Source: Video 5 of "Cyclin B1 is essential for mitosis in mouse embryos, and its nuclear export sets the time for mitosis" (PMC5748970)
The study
The authors film living preimplantation mouse embryos from a Cyclin B1 knockout line, cultured in a multiwell imaging chip and genotyped afterwards by PCR, to ask what Cyclin B1 and its location in the cell do in cell division.

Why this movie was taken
Phosphatases oppose Cyclin-Cdk kinases. Cyclin B1-null embryos at the four-cell stage were treated with okadaic acid (250 nM), used to inhibit the phosphatase PP2A. Embryos were injected with EB3-GFP (labels microtubules, especially growing ends) and H2B-RFP (chromatin). Two greyscale panels show the same field: left appears to be EB3-GFP and right H2B-RFP; this is inferred from the signal, as the panels are not labelled. Not every cell need carry the markers. Spinning-disk confocal, 63x objective. The printed clock runs from 00:00 to 14:40, read as hours:minutes as in the paper's other time-lapses. The interval for this movie is not stated and there is no scale bar.

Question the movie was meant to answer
How do the chromatin, the nucleus and the microtubules of a Cyclin B1-null embryo behave over time in okadaic acid?

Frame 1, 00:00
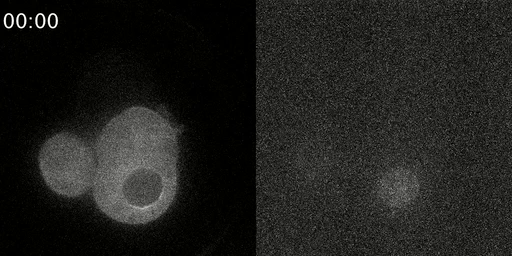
This blastomere is in interphase: its nuclear envelope is closed and its chromatin decondensed. EB3-GFP fills the cytoplasm but is largely kept out of a smooth, round nucleus, and H2B-RFP spreads diffusely through that nucleus, with no condensed chromosomes. EB3-GFP is enriched along one side of the nuclear rim, probably where microtubules gather against the envelope. No spindle is visible. The elongated mass around this nucleus may be two overlapping blastomeres; the smaller neighbour shows no clear nucleus in this plane, so its state cannot be judged.

Normally, Cyclin B1-Cdk1 activity rises in G2 and phosphorylates many proteins, so that chromosomes condense, the envelope and lamina come apart, and interphase microtubules reorganise into a spindle. PP2A, especially with its B55 subunit, removes many of these phosphates, so mitotic entry depends on the balance between kinase and phosphatase. Early mouse divisions can run on maternal supplies; embryos lacking their own Cyclin B1 are known to stop in G2 at about the four-cell stage.

Okadaic acid tests whether weakening the phosphatase side lets remaining kinases, perhaps Cdks bound to other cyclins, bring about mitotic changes. It can also inhibit related phosphatases such as PP1, so any response need not reflect PP2A alone.

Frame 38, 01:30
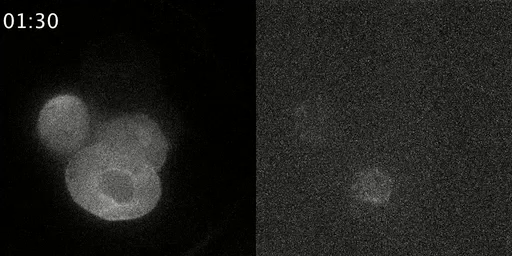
The injected blastomere is beginning to reorganise its nucleus, in a way that resembles early mitotic entry. Through 01:10 the nucleus stays round to slightly oval and excludes EB3-GFP. By 01:30 it is smaller and angular, with bright EB3-GFP patches on opposite sides of its rim. H2B-RFP has become more compact and uneven, stronger toward the edge, as though chromatin is starting to condense against the envelope, though the signal is noisy.

Okadaic acid is probably letting phosphates accumulate on lamins and chromatin proteins, softening the nucleus, while microtubules at the rim may press or pull it out of shape. EB3-GFP is excluded less sharply than before, which could mean the envelope is starting to leak, but a tilted or off-centre optical section would look similar. The boundary is still recognisable, so breakdown is not established, and no spindle has formed.

A deepening cleft now supports the earlier suspicion that the elongated mass is two blastomeres.

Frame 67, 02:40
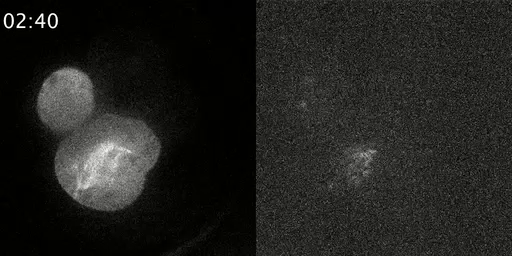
The blastomere has gone into a mitosis-like state: its nucleus has come apart and its microtubules are building a spindle-like array around the chromosomes. EB3-GFP exclusion disappears by 01:40, and by 01:50 EB3-GFP is enriched where the nucleus had been, so the envelope has very probably broken down, strengthening the earlier hint of leakage. H2B-RFP breaks up from a diffuse disc into clumps, consistent with condensing chromosomes. Microtubules form a bright focus by 02:20, and at 02:30 a patch and an arc on opposite sides of the chromosomes; the EB3-poor core between them is filled by dense chromatin, so it is not a re-formed nucleus. By 02:40 long bundles reach toward the cortex.

Early mouse embryos lack centrioles, so chromatin and small organising centres probably nucleate these microtubules (PMC3898710). Okadaic acid may let remaining kinases drive entry without zygotic Cyclin B1, though this movie has no untreated control. The array is bent and uneven, and the chromosomes form no clear metaphase plate, so it is either immature or faulty.

In the small neighbour, one or two H2B-RFP spots stand out from a faint haze at 02:00 and again from 02:30, perhaps condensing chromatin mostly outside the section. The main mass has rounded and its cleft is shallower, making the two-blastomere reading less certain.

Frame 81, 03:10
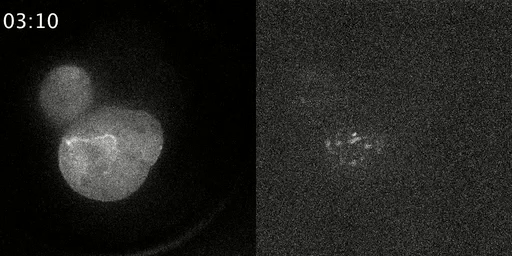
The blastomere stays in its mitosis-like state, but its microtubule array is failing to mature into a working spindle. At 02:50 the bundles gather into a thick, curved band with one end against the cortex. By 03:00 the band is shorter, and at 03:10 only a thin, kinked strand remains, with a bright focus near the cortex. Some of the array may have turned out of the optical section. Meanwhile H2B-RFP resolves from a clumpy mass into separate bright spots, probably more fully condensed chromosomes, spread over a wider area. They form neither a plate nor two separating groups, so this is not anaphase.

Of the earlier options, immature or faulty, faulty now looks likelier. In other cells, PP2A-B56 steadies kinetochore-microtubule attachments by opposing Aurora B. Inhibiting it here may leave chromosomes poorly held, while excess phosphorylation of microtubule regulators could destabilise the array. Missing Cyclin B1 could also contribute; this movie cannot separate the two.

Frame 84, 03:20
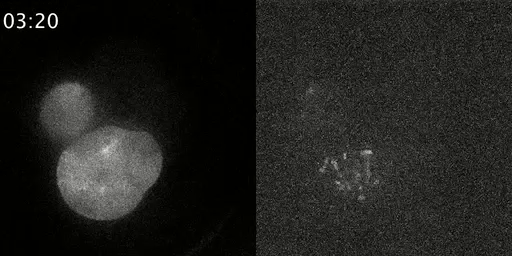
The blastomere remains in its mitosis-like state, but its microtubules and chromosomes are losing their shared organisation. The long kinked strand is gone from this plane. EB3-GFP now marks a short streak toward the side facing the small neighbour, plus a few faint foci deeper in the cell. The whole embryo has shifted, so some of this change may be a different optical section, and 10 minutes is ample time for microtubules to disassemble and regrow elsewhere.

The chromosomes look more condensed and separate: H2B-RFP resolves into short rods and dots in a broad, loose ring, spread further across the cell than at 03:10. One rod lies beside the EB3-GFP streak and others near the deeper foci, so local microtubules may still contact individual chromosomes. Without a bipolar array to balance pulling and pushing, they probably cannot be gathered into a plate. With no two opposing groups, this scattering still does not look like anaphase, and I see no cleavage furrow forming.

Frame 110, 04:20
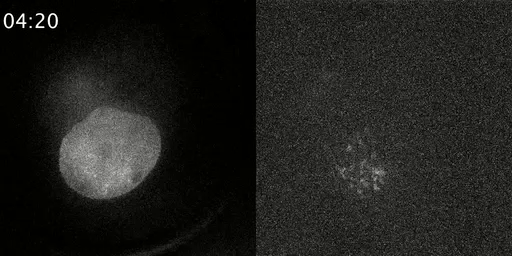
The blastomere remains arrested in its mitosis-like state, repeatedly reworking its microtubules without building a stable bipolar spindle. Already by 03:30 the EB3-GFP streak facing the neighbour is gone and bright bundles lie near the opposite cortex. They fan out by 03:40, round up into a compact focus by 03:50, still mark a bright patch at the cortex at 04:00, and spread into weaker patches by 04:20. Microtubules therefore still grow, but their organisation does not last; altered phosphorylation of their regulators is a probable cause, although the neighbour's loss of focus shows that the optical section has shifted too.

The chromosomes remain condensed as scattered H2B-RFP spots, looking sparser around 04:00 and more closely clustered by 04:20, with their densest part near the EB3-GFP patches. Local microtubules may be holding them, but they form no plate or separating groups.

About two and a half hours after apparent envelope breakdown, neither furrow nor re-formed nucleus is visible. Unattached kinetochores may keep the spindle checkpoint active, while phosphatase inhibition could itself hinder exit; the movie cannot distinguish these.

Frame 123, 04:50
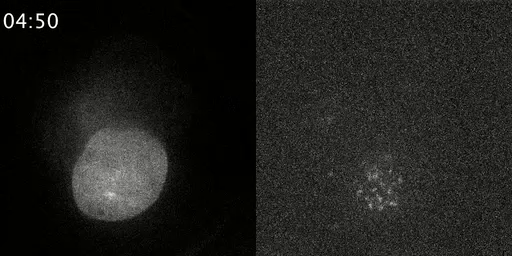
The blastomere makes another brief attempt at organising its microtubules and again fails to hold it, while its chromosomes stay condensed. By 04:30 EB3-GFP gathers into two patches on opposite sides of the chromosome cluster. By 04:40 one is a set of short, bright bundles while the other fades, and at 04:50 a single compact focus remains within the edge of the cluster. Two opposing patches could have been a start at bipolarity, but the poles either merged, lost one partner, or left the drifting optical section. In other cells, kinesin-5 and crosslinkers hold poles apart; their regulation is probably disturbed here.

H2B-RFP shows rods at 04:40, then well-separated dots in a rounded cluster around and beside the focus. This suggests some microtubule contact keeps the chromosomes together, without forces that could align them. The shallow indentation facing the neighbour persists to 04:40 and then softens; with no separated chromosome groups, it is not a cytokinetic furrow.

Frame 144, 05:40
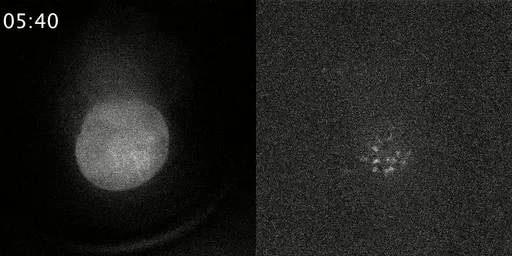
The blastomere remains in its mitosis-like state nearly four hours after apparent envelope breakdown, with condensed chromosomes but only weak, short-lived microtubule assemblies. By 05:00 the compact EB3-GFP focus has broken into several small foci among the chromosomes. It blurs into a diffuse patch by 05:20, gathers into a short streak at 05:30, then fades again by 05:40. The microtubule foci therefore seem to split and regroup rather than settle into two poles, which weakens the idea that two poles simply merged at 04:50. Growth probably continues near chromatin while bundling and pole-focusing fail, although the drifting section could hide some structures.

At 05:00 a file of H2B-RFP spots extends from the off-centre cluster back toward the middle of the cell. It is fainter at 05:10 and gone by 05:20, leaving a rounded, loosely ring-like cluster that overlaps the EB3-GFP patch. Microtubules may have pulled these chromosomes briefly, but no clear EB3-GFP bundle runs along the file, and it has no opposing partner group, so it is not anaphase. With no plate, furrow or re-formed nucleus, mitotic exit is still not visible.

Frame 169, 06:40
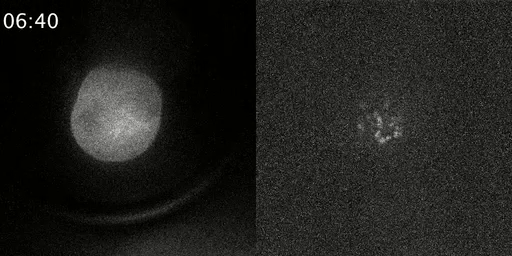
The blastomere remains in its mitosis-like state about five hours after apparent envelope breakdown, and its microtubules make a more sustained but one-sided attempt at assembly. At 05:50 EB3-GFP marks separate foci around the chromosomes. From 06:10 it forms a broad patch among them, sharpening by 06:30 into a kinked bundle reaching toward the nearby cortex, then blurring into a wedge by 06:40. Growth and some bundling clearly persist, so the weak signal at 05:40 was not a steady decline, but no stable opposing pole appears.

The condensed chromosomes flatten into a loose band around 06:10 to 06:30, then rearrange into a hooked cluster. The band lies roughly along the bundle rather than across it, so it is probably chromosomes caught alongside microtubules, not a metaphase plate. Attachments may form but turn over without balanced tension.

The zone poor in EB3-GFP near the opposite cortex contains no visible H2B-RFP, so it is unlikely to be a re-formed nucleus; organelles may exclude EB3-GFP there.

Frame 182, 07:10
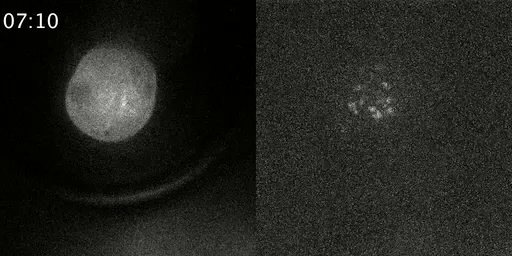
The blastomere stays in its mitosis-like state nearly five and a half hours after apparent envelope breakdown, and its microtubules again concentrate at one site without making a bipolar spindle. The broad EB3-GFP wedge persists at 06:50, with a short streak at its cortical end by 07:00. By 07:10 a brighter, compact focus lies deeper in the cell, with faint strands around it. Microtubules may have been gathered inward by minus-end motors such as dynein, or the first structure may have disassembled and another grown; 10 minutes allows either, and a shifted optical section could contribute.

The condensed chromosomes loosen from the hook into separate H2B-RFP clumps in an open ring, several flanking the new focus. This resembles chromosomes held around a single pole, but the ring also existed before the focus sharpened, so the focus need not have made it. One clump lies away from the others at 07:00, without an opposing partner group, so this is not anaphase. The EB3-GFP-poor zone still lacks visible chromatin, and no furrow appears.

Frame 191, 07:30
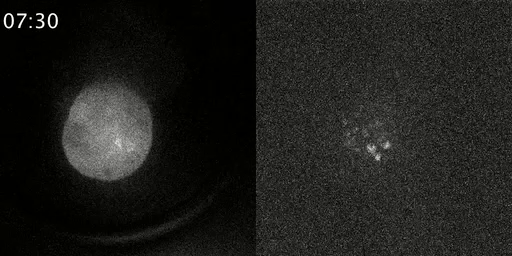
The blastomere remains in its mitosis-like state, and its microtubules keep turning over at the same off-centre site instead of building two separated poles. By 07:20 the compact EB3-GFP focus has loosened into a small, uneven patch. By 07:30 it has sharpened again into a short streak with a weaker spot close beside it. This pair could be one focus splitting or two small assemblies growing independently, but they lie too close together, with no array between them, to count as a bipolar spindle.

The chromosomes hold their open, scattered arrangement at 07:20. By 07:30 three brighter H2B-RFP clumps lie right around the EB3-GFP foci, while the rest look fainter. Local microtubules may be gathering a few chromosomes into clumps, although the embryo is drifting and the fainter chromosomes may simply have left the optical section. Dimming alone is therefore not evidence of decondensation, and neither a plate nor a furrow is visible.

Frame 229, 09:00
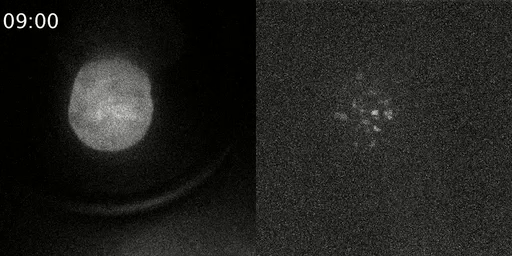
The blastomere remains in its mitosis-like state about seven hours after apparent envelope breakdown, but its microtubules now spread from the off-centre site across the middle of the cell. The EB3-GFP foci broaden into a speckled patch at 07:40, gather into their brightest, most compact focus at 07:50, and loosen by 08:10. By 08:30 they have become an arched, branching array, which breaks into patches at 08:40 and forms a diffuse band with a small focus at one end by 09:00. Microtubules probably still grow near chromatin, but bundling and pole focusing do not last. The band has no matching second pole, so it is not a convincing bipolar spindle.

Two bright chromosome clumps stay beside the focus while it is compact, to 08:00, then disperse as it loosens. This fits local microtubules holding a few chromosomes together, rather than chromosomes sticking permanently. H2B-RFP spots form an open ring until about 08:00, a loose arc by 08:20 to 08:40, and a wider scatter by 09:00. Drift through the optical section may contribute, but the discrete spots argue against decondensation. The arc is ragged and transient, so it is not a convincing metaphase plate, and no furrow or re-formed nucleus marks exit.

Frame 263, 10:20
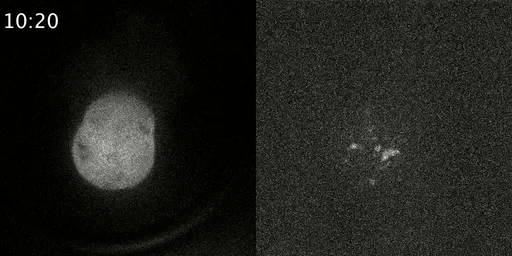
The blastomere remains in its mitosis-like state more than eight hours after apparent envelope breakdown, but its microtubule array is fading while its chromosomes gather into fewer clumps. EB3-GFP forms a broad, speckled central patch at 09:10 to 09:20, becomes diffuse by 09:40, and by 10:00 to 10:20 shows only weak mottling. Microtubule growth or bundling has probably declined, though earlier fading was reversible and the embryo is still drifting through the optical section.

H2B-RFP changes from a ring of separate spots at 09:20 to an irregular row of brighter clumps from 09:40, the largest near one side of the cell by 10:20. Because the clumps last as the array fades, chromosomes may be sticking together rather than being actively collected; missing out-of-focus chromosomes could exaggerate this. The uneven row is no convincing metaphase plate.

Two cortical zones exclude EB3-GFP but contain no clear chromatin, so they are probably organelle-rich rather than nuclei. The shallow shoulders on the cell do not deepen into a furrow, and exit is not evident.

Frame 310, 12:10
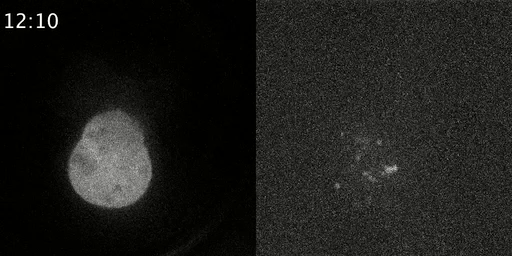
The blastomere remains in its mitosis-like state about ten and a half hours after apparent envelope breakdown, but it has largely stopped building microtubule arrays. EB3-GFP shows only faint speckles near one side at 10:40 and is then almost even through the cytoplasm. With no lasting recovery in nearly two hours, this looks less like another pause between attempts. Either microtubule growth has fallen, or short microtubules persist without being bundled; EB3-GFP cannot tell these apart here.

The chromosomes stay condensed. One H2B-RFP clump persists on one side: it loosens at 11:10 to 11:20, packs together again at 11:30, and stretches into a short bar by 11:50 to 12:10, while small spots lie scattered. This supports chromosomes sticking together, but not a collapse of the whole set.

The shoulders deepen, giving a waist by 11:30. With no segregated chromosome groups, it is unlikely to be normal cytokinesis. The smaller lobe is about a quarter dimmer than the larger body, which revives the two-blastomere reading; alternatively, okadaic acid may be raising myosin activity and deforming the cortex.

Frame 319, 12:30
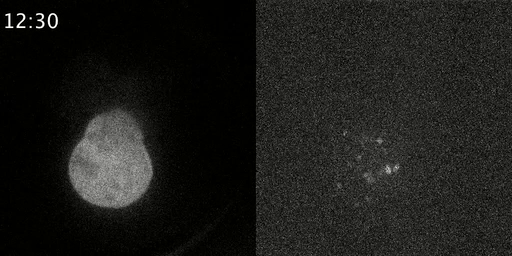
The blastomere remains in its mitosis-like state, and its chromosomes are now nearly stationary. EB3-GFP stays almost even through the cytoplasm with no new array, so little machinery seems left to move them: most H2B-RFP spots keep roughly their places for 20 minutes.

The exception is the short chromatin bar, which by 12:20 has resolved into two compact spots that remain close together at 12:30. They do not keep moving apart and no spindle lies between them, so this is not anaphase. Stuck chromosomes may have come loose, which tempers the idea of steady sticking, or the bar may have turned. PP2A bound to shugoshin protects sister cohesion in other cells, so its inhibition could loosen sister chromatids, but single chromosomes are not resolved here.

The waist sharpens slightly. A few spots lie near its level, but none is clear within the smaller lobe, so this could be a cortical bulge or a second blastomere whose chromatin is outside the plane.

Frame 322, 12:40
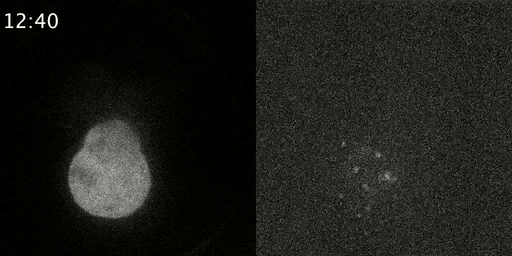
The blastomere remains in its mitosis-like state, with condensed chromosomes but no visible machinery to move them. The whole embryo drifts during these 10 minutes, and most H2B-RFP spots travel with it, keeping roughly the same arrangement. This looks like passive carriage with the cytoplasm rather than transport along microtubules, and it fits EB3-GFP staying almost even, with no focus or bundle.

The two compact spots that came from the chromatin bar lie slightly closer together, and one has dimmed. They are not separating, which further weighs against anaphase. They may be turning or leaving the optical section, so their dimming is not evidence of decondensation or sticking.

The waist persists without clearly deepening, and no distinct chromatin appears well inside the smaller lobe. A second blastomere or a cortical bulge both remain possible, but no active cytokinesis is evident, and no nucleus has re-formed.

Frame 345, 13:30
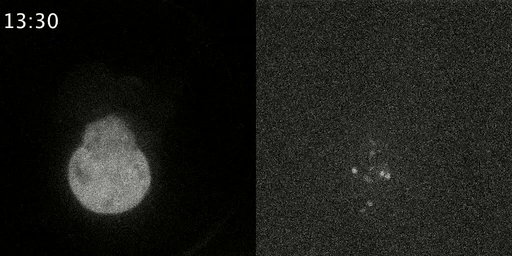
The blastomere remains in its mitosis-like state nearly twelve hours after apparent envelope breakdown, with condensed chromosomes and no lasting microtubule array. EB3-GFP stays nearly even. A tiny bright speck near the edge of the smaller lobe at 13:00 is all but gone by 13:10, too brief to show that assembly has resumed.

The two chromatin spots from the earlier bar appear as one elongated clump at 12:50, then as a touching pair through 13:30. They are probably still joined and turning, which weakens the idea that stuck chromosomes had come loose. H2B-RFP is now concentrated in a few compact, bright clumps while others fade; chromosomes may be compacting or sticking further, or leaving the optical section.

The waist sharpens, and a step in EB3-GFP brightness across it at 13:10 leaves the larger cell with a nearly complete round outline by 13:30. This favours a second, overlapping blastomere over a cortical bulge, although a pinched-off lobe is possible. Without segregated chromosomes, normal cytokinesis remains unlikely.

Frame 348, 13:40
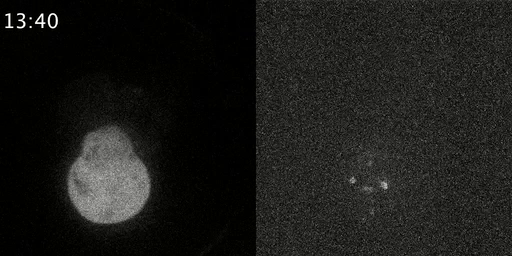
The blastomere remains arrested in its mitosis-like state, about twelve hours after apparent envelope breakdown, with no sign of exit or renewed microtubule assembly. The embryo drifts during these 10 minutes and the H2B-RFP spots travel with it, keeping nearly the same arrangement. With EB3-GFP still almost even, this again fits passive carriage in the cytoplasm rather than transport along microtubules.

The touching chromatin pair now appears as a single compact clump. This supports the reading that they are joined and turning, although closer packing or blur could also merge them. A central spot brightens into a short bar while the one farthest from the waist fades; such opposite changes suggest chromosomes moving through the optical section, not general decondensation or H2B-RFP loss.

The EB3-GFP-poor zone near the cortex still holds no clear chromatin, so it is unlikely to be a re-formed nucleus. The waist persists without clearly deepening, leaving the overlapping-blastomere reading favoured but unproven.

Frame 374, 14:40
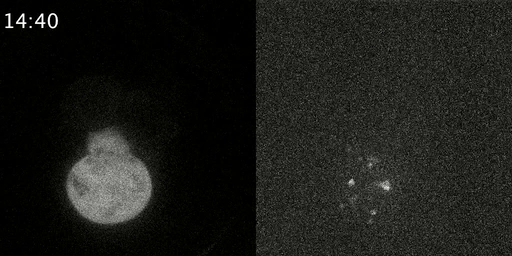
The blastomere ends the movie still in its mitosis-like state, almost thirteen hours after apparent envelope breakdown. EB3-GFP stays nearly even, with no new focus or bundle, and no nucleus re-forms.

The chromosomes remain condensed in an open, ring-like scatter. The largest H2B-RFP clump persists and becomes more irregular, so some chromosomes probably remain stuck together. Spots far from the waist reappear at 13:50, supporting the view that their earlier fading was movement through the optical section. The central bar fades while spots near the waist brighten, but no two groups separate.

The waist narrows and the larger cell rounds up further, strengthening the second-blastomere reading, although cortical contraction pinching off a lobe remains possible.

Overall, okadaic acid treatment is followed by nuclear breakdown and chromosome condensation without zygotic Cyclin B1, but not by a lasting bipolar spindle or chromosome segregation. Weakened phosphatase activity may therefore permit entry while disrupting spindle assembly and exit, though drug toxicity could contribute to the late inactivity.

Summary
Mitotic entry depends on kinases adding phosphates faster than phosphatases such as PP2A remove them. Embryos lacking their own Cyclin B1 are known to stop in G2 (PMC7265330), and okadaic acid tips this balance by weakening phosphatases. At 00:00 the blastomere is in interphase, with diffuse chromatin in a round nucleus that excludes EB3-GFP. By 01:30 the nucleus is smaller and angular. The exclusion is lost by 01:40 to 01:50, so the envelope has very probably broken down, and chromatin condenses. Microtubules flank the chromosomes on two sides at 02:30 and form long bundles by 02:40, but these shrink to a kinked strand by 03:10 and the chromosomes scatter. Until about 09:20 the cell repeatedly builds foci, short bundles and patches (04:20, 07:10), none becoming a lasting bipolar spindle. The arrays fade from 09:40, and no lasting one returns after 10:40. Chromosomes stay condensed, increasingly as a few bright clumps, to 14:40. I see no convincing metaphase plate, anaphase or re-formed nucleus.

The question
In okadaic acid, this Cyclin B1-null blastomere loses its nuclear boundary and condenses its chromatin (00:00 to 01:50), then makes only transient, disorganised microtubule arrays (02:40, 04:20, 07:10) and remains mitosis-like, without segregating chromosomes, to 14:40. The movie answers the descriptive question clearly for one cell, although drift through the optical section makes individual losses of signal uncertain. It answers the causal question only partly, because it contains no untreated null or treated wild-type embryo. In the study's Video 2, apparently untreated, null four-cell nuclei stay round for more than a day; one condenses its chromatin for about two hours and then reverses. What stands out here is therefore loss of the nucleus and lasting condensation, consistent with phosphatase activity holding back entry when Cyclin B1 is absent. The movie cannot separate PP2A from related phosphatases, or drug effects from missing Cyclin B1 in the spindle failure.

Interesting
1. Visible microtubule arrays disappear hours before the movie ends, while chromosomes stay condensed (09:40 onward). Microtubule growth or bundling may fail separately from the condensed state, or the cell may be sickening. I am fairly sure of the fading, unsure of the cause. Test with full z-stacks, tubulin staining, drug washout and viability markers.

2. Scattered chromosomes give way to fewer, brighter clumps (07:10 versus 12:30 and 14:40). They may stick together when unattached, perhaps through altered surface proteins such as Ki-67, which normally keeps mitotic chromosomes apart (PMC8786303). Confidence is moderate to low, because chromosomes leave the plane. Test with z-stacks, centromere labels and chromosome spreads, which would also show whether sister cohesion is lost.

3. A waist deepens from about 11:30 and narrows by 14:40 without chromosome segregation, while the larger cell keeps its width. An overlapping second blastomere, losing contact as the cells round, is likelier: in the study's Video 3, null blastomeres whose chromatin stays condensed also round up and part. Myosin-driven pinching remains possible. Confidence is low to moderate. Test with a membrane marker in three dimensions, a myosin reporter and a myosin inhibitor.

